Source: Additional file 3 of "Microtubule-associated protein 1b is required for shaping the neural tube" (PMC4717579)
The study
The authors examine neural convergence in zebrafish embryos, the stage when cells of the neural plate move toward the dorsal midline as the neural tube is shaped. They test what microtubules, and a protein that binds them, do in this process, using drugs, morpholinos and a truncated protein.

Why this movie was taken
It is the untreated wild-type control, at high magnification, for a matching movie of an embryo treated with the microtubule-destabilizing drug nocodazole. Scattered cells express membrane-targeted GFP (shown in grey), which outlines the cell surface; unlabelled cells are not seen. Single-panel confocal time-lapse, dorsal view, anterior toward the top. The midline is not marked and there is no scale bar. The printed clock runs from 0 to 780 sec. The caption gives 1 min intervals and about the 2–3 to 6–7 somite stage, but the text gives an earlier stage (tailbud to 1 somite), and the clock covers only 13 min, so exact stage and interval are unsure. The bright round objects are not identified.

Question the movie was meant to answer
What do the shape, membrane protrusions and position of labelled neural cells do over time in an untreated embryo?

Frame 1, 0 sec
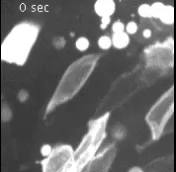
The zebrafish neural plate is a sheet of cells that narrows as they converge on the dorsal midline, supplying the neural tube with tissue. In earlier work on zebrafish, converging neural cells elongate, point protrusions mainly toward the midline and pull or crawl between neighbours. Actin drives the protrusions and myosin the contraction, while microtubules probably help to hold the elongated shape and keep the protrusions directed. This untreated embryo sets the baseline for asking what is lost when nocodazole removes microtubules. Membrane-targeted GFP outlines only scattered cells, so the dark spaces between them are probably filled with unlabelled neighbours.

At the start, several cells are already polarized in shape. One well-isolated cell is a spindle tapering at both ends, with a faint membrane extension beyond its posterior tip. A fainter neighbour and a group of overlapping narrow cells posterior to it lie along a similar axis, oblique to the anterior–posterior axis, suggesting a shared tissue-level cue or constraint. Another cell narrows to a posterior point, near which lies a thin process that may belong to it. Not all cells are spindles; some are broader or blunt. With the midline unmarked, a single frame cannot show which tips lead or whether the cells are moving. The bright spheres, perhaps debris or dying-cell fragments, are unidentified.

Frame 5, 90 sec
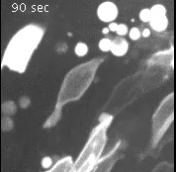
The neural cells are remodelling their ends within tens of seconds while keeping their shared oblique axis. The isolated spindle cell develops a shoulder at its posterior taper by 30 sec, and by 90 sec a narrow neck joins the cell body to a broader lobe, while its anterior end draws into a longer point. The spheres and other cells also shift posteriorly, so the lobe's displacement is largely shared drift, not evidence of crawling. Actomyosin may be constricting the neck and pushing cytoplasm into the lobe, or the cell may be squeezing between unlabelled neighbours; a small focus change could exaggerate the effect.

Among the clustered cells, a rounded, bleb-like knob appears beside an anterior tip by 90 sec, and a neighbour lengthens its thin anterior process against the drift. At the cell with the narrow posterior point, the thin, forked process brightens at 60 sec and dims by 90 sec, still in contact with the tip. Its faint membrane also continues past the tip on the far side, so it could be the edge of a faint neighbour as easily as this cell's own protrusion. Both ends of the cells can thus be active, but with no midline marked, neither can be called leading.

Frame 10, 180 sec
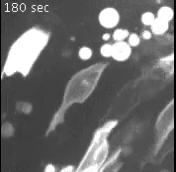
The isolated neural cell is turning its blunt posterior lobe into a slender process, so protrusions here change form as well as extend and retract. The lobe sharpens by 150 sec, leaving a small spur on its side, and by 180 sec the process is longer. Its tip has moved posteriorly more than the cell body or most spheres, so some of this is real extension beyond the shared drift. The neck now merges into the taper rather than pinching further, which weakens the idea of progressive constriction. Actin assembly at the tip, or squeezing between unlabelled neighbours, could draw the lobe out.

In the posterior cluster, the anterior knob becomes squared and forked at 120 sec, then a tapered protrusion along the common axis; a side bump regresses by 150 sec. Off-axis protrusions may thus be short-lived. A bright spot inside the isolated cell is probably internal membrane, perhaps Golgi or endosomes, though a focus shift may have revealed it.

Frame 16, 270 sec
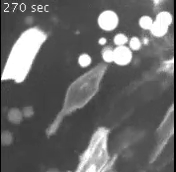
The isolated neural cell has stopped lengthening its posterior process and is instead moving its body toward a nearly stationary posterior tip. The side spur is gone by 210 sec, and the process thins to a stalk with a small blunt foot by 270 sec. The tip barely advances, while the cell body and its internal bright spot shift posteriorly, so the process shortens slightly. The foot may be gripping neighbours or matrix while cortical contraction moves cytoplasm toward it, but the nearby spheres also drift posteriorly, so tissue flow could carry the body. From 210 sec the anterior taper reaches the sphere cluster, whose glare hides its end, so what that end does is uncertain. The spot's persistence favours internal membrane over a brief focus effect.

In the posterior cluster, the tapered anterior protrusion becomes squared by 240 sec and ends as a blunt, shorter tip. Protrusions along the common axis are therefore short-lived too, like the off-axis bump. The cells nevertheless keep their shared orientation, so elongation outlasts individual protrusions.

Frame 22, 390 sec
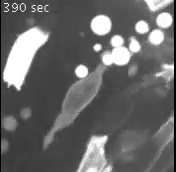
The isolated neural cell resumes lengthening, so the earlier stall at its posterior end was only a pause. The posterior foot broadens by 300 sec, becomes ragged by 330 sec, then sharpens as the tip advances steadily. The cell body follows more slowly, so the distance from body to tip grows by roughly a tenth. Nearby spheres drift unequally, so tissue flow remains hard to subtract, but drift alone would not separate the tip from its own body. The anterior taper still ends under the glare of the spheres, so whether that end stays anchored cannot be judged.

From 330 sec the base of the process fills, and by 390 sec it forms a lobe, set off by a shoulder from an oval body; the visible part of the anterior taper also narrows to a neck. Cytoplasm is probably entering the process ahead of a bulkier body, perhaps held back by the nucleus, which is unlabelled. The internal bright spot fades, by dispersal or loss of focus.

Other cells also remodel their ends: the clustered cell's anterior tip goes from squared to pointed and back to flat, and the brightest cell's posterior edge becomes jagged.

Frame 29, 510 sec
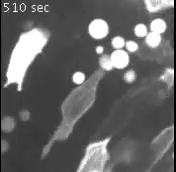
The isolated neural cell is shifting its bulk toward its posterior process, with the tip advancing too, so the body no longer lags as it did before 390 sec. The body and the lobe move posteriorly about as far as the tip, leaving a longer, broader neck behind a compact, angular body; the far end of that neck is hidden by the spheres. The nearest sphere moves almost as far, so much of this may still be drift; the swelling of the lobe at the base of the process is the stronger evidence for internal redistribution. Cortical contraction could drive it. The lobe slims from 420 to 480 sec, then swells with a ragged margin by 510 sec, suggesting local actin activity.

The brightest cell develops two posterior prongs by 480 sec. Their tips barely advance while the cell narrows behind them, so they may be partly attachments left by withdrawing membrane. The clustered cell's flat anterior edge becomes a one-sided point. A bright cell anterior to the cluster holds a tapered process until 480 sec and has shortened it by 510 sec. The faint neighbour present from the start shows both its edges again, probably returning to focus, and still lies along the shared oblique axis.

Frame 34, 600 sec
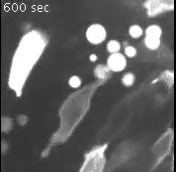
The isolated neural cell is again moving its bulk toward a stalled posterior tip, as it did before 270 sec. The tip holds nearly still while the body and lobe shift posteriorly, so the process shortens to a stalk with a small bulb at its end. The boundary between lobe and body smooths and the anterior neck thins, suggesting that cytoplasm is leaving the anterior end. Tip advance and body displacement thus seem partly uncoupled. The tip may be anchored while the cortex contracts, but spheres drift posteriorly too, so the tissue could be carrying the body toward it.

The brightest cell loses one posterior prong, which thins to a fine strand by 570 sec and is gone by 600 sec. The other becomes a stub and moves about as far as the nearby spheres. This fits a failing attachment or a withdrawn protrusion. The bright cell anterior to the cluster re-extends its tapered process as a slender spike from 540 sec, beyond the drift. The spike points well off the shared oblique axis, by roughly 20 to 30 degrees, so one cell can withdraw and rebuild a protrusion within a minute, and not every protrusion follows the axis of elongation.

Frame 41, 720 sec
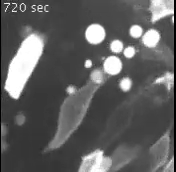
The isolated neural cell ends its stretched, two-part phase and returns to a smoother, slightly shorter spindle. Its posterior bulb and stalk give way to a broad taper by 660 sec, and the tip withdraws although nearby spheres drift posteriorly, so this is real retraction. Cytoplasm and membrane from the body may be filling the stalk as cortical tension rounds off the steps. The anterior neck thins at 630 sec but is broader by 690 sec, weakening my idea of steady emptying toward the posterior end; a focus shift may contribute, since a flanking sphere dims and another cell appears beside the cluster.

The brightest cell's posterior stub is absorbed into a broad, oblique edge. The clustered cell's one-sided point flattens by 720 sec, while a blunt cell at the anterior edge sharpens a posterior corner. Elongated cells keep their common axis as their ends turn over.

Two touching spheres slide together until they look like one round body. Their joint outline shrinks by about a third, more than the merging of two equal drops would give, so one lying over the other is likelier than fusion.

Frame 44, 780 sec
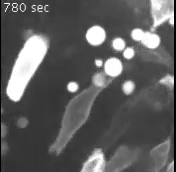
The isolated neural cell reorganizes its posterior end again, so the smooth spindle at 720 sec was a passing state, not a settled one. Its fine point withdraws into a blunt foot by 750 sec. By 780 sec the foot is notched between two small corners on a narrower process, and the body is again angular. Local actin growth at the corners, or membrane left behind at attachments, could make this shape. The end gains little length beyond the drift.

The brightest cell's angular posterior edge becomes a smooth dome, probably as cortical tension takes over where protrusion has ceased. The clustered cell's flat anterior edge narrows to a blunt peak. The blunt cell at the anterior edge draws its sharpened posterior corner into a short, fine thread with a small bead at its end.

The two overlapping spheres are again seen as a pair by 750 sec, so they had not fused.

Over 13 min, these untreated cells kept an elongated shape and a common oblique axis, which turned by less than about ten degrees, while individual protrusions came and went. Without a midline reference, the movie cannot show whether that activity drove convergence.

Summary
In earlier zebrafish work, neural plate cells converge with actin-rich protrusions directed mainly toward the midline and tug on neighbours with oscillatory contractions [PMC12509490]. Actin probably drives the protrusions, myosin contraction moves the body, and microtubules help maintain shape and direction. None of these is labelled here.

From 0 sec, several cells were elongated along a common oblique axis. The isolated cell was already a spindle and remodelled its posterior end repeatedly. It formed a lobe by 90 sec and a slender process by 180 sec, paused until 270 sec, then lengthened again to 390 sec, its tip still advancing to 510 sec. The distance from its body to its posterior tip grew by about a quarter by 480 sec. The body then caught up, leaving that distance shorter than at the start by 780 sec. Its anterior end was hidden by the spheres for much of the movie, so its whole length is less certain. The brightest cell developed and lost posterior prongs, becoming a smooth rod. A clustered cell's anterior end alternated between points and flat edges. Cells and nearby spheres shifted posteriorly together, so much of the displacement was probably shared drift. The common axis outlasted individual protrusions.

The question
The movie answers the question partly. Shape is clearest: elongated cells keep their oblique axis (0, 180, 390, 600 and 780 sec) to within about ten degrees, though their outlines change. Protrusions are dynamic and mostly near the long axis, appearing, blunting and retracting within one to a few minutes. Examples are the isolated cell's posterior process (180–600 sec) and the brightest cell's lost prong (480–600 sec). One cell's spike, shortened at 510 sec and rebuilt from 540 sec, points well off that axis. Position is least certain. The cells shift posteriorly, but so do the spheres, and unequally. The spheres may also lie in another layer: neural plate cells are known to glide beneath a stationary enveloping layer [PMC12509490]. With no marked midline, the movie cannot show medial bias or convergence. In the matching nocodazole movie most labelled cells are blunt, polygonal or round, which fits a need for microtubules in elongation, but embryo and field differ and no cell is seen before and after the drug.

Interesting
1. The isolated cell's tip and body move partly out of step: its tip leads to 390 sec, and its body approaches a nearly stationary tip by 600 sec. This could reflect separate protrusion and contraction steps. Confidence in the uncoupling is moderate; the mechanism is a guess. Imaging nuclei, actin and myosin, then inhibiting myosin, would test it.

2. The brightest cell becomes longer and narrower, each by a little over a tenth, between 450 and 780 sec as its posterior edge goes from pronged to smooth. Before that the field edge cuts it off, so its earlier growth cannot be trusted. Elongation may continue without lasting prongs, or neighbours may squeeze the cell. Confidence is moderate for the lengthening and low for the cause, because signal saturation and focus affect its outline. Three-dimensional imaging with all membranes labelled, plus laser cuts of neighbouring junctions, would help.

3. The common axis persists while protrusions turn over, suggesting a tissue-level cue or mechanical constraint. In the low-magnification control movie, most elongated cells lie closer to the mediolateral axis than these do, so this field may be rotated or its region may differ. Confidence is moderate, from few cells. Tracking many cells relative to a marked midline, and transplanting wild-type cells into polarity-deficient hosts, would test it.

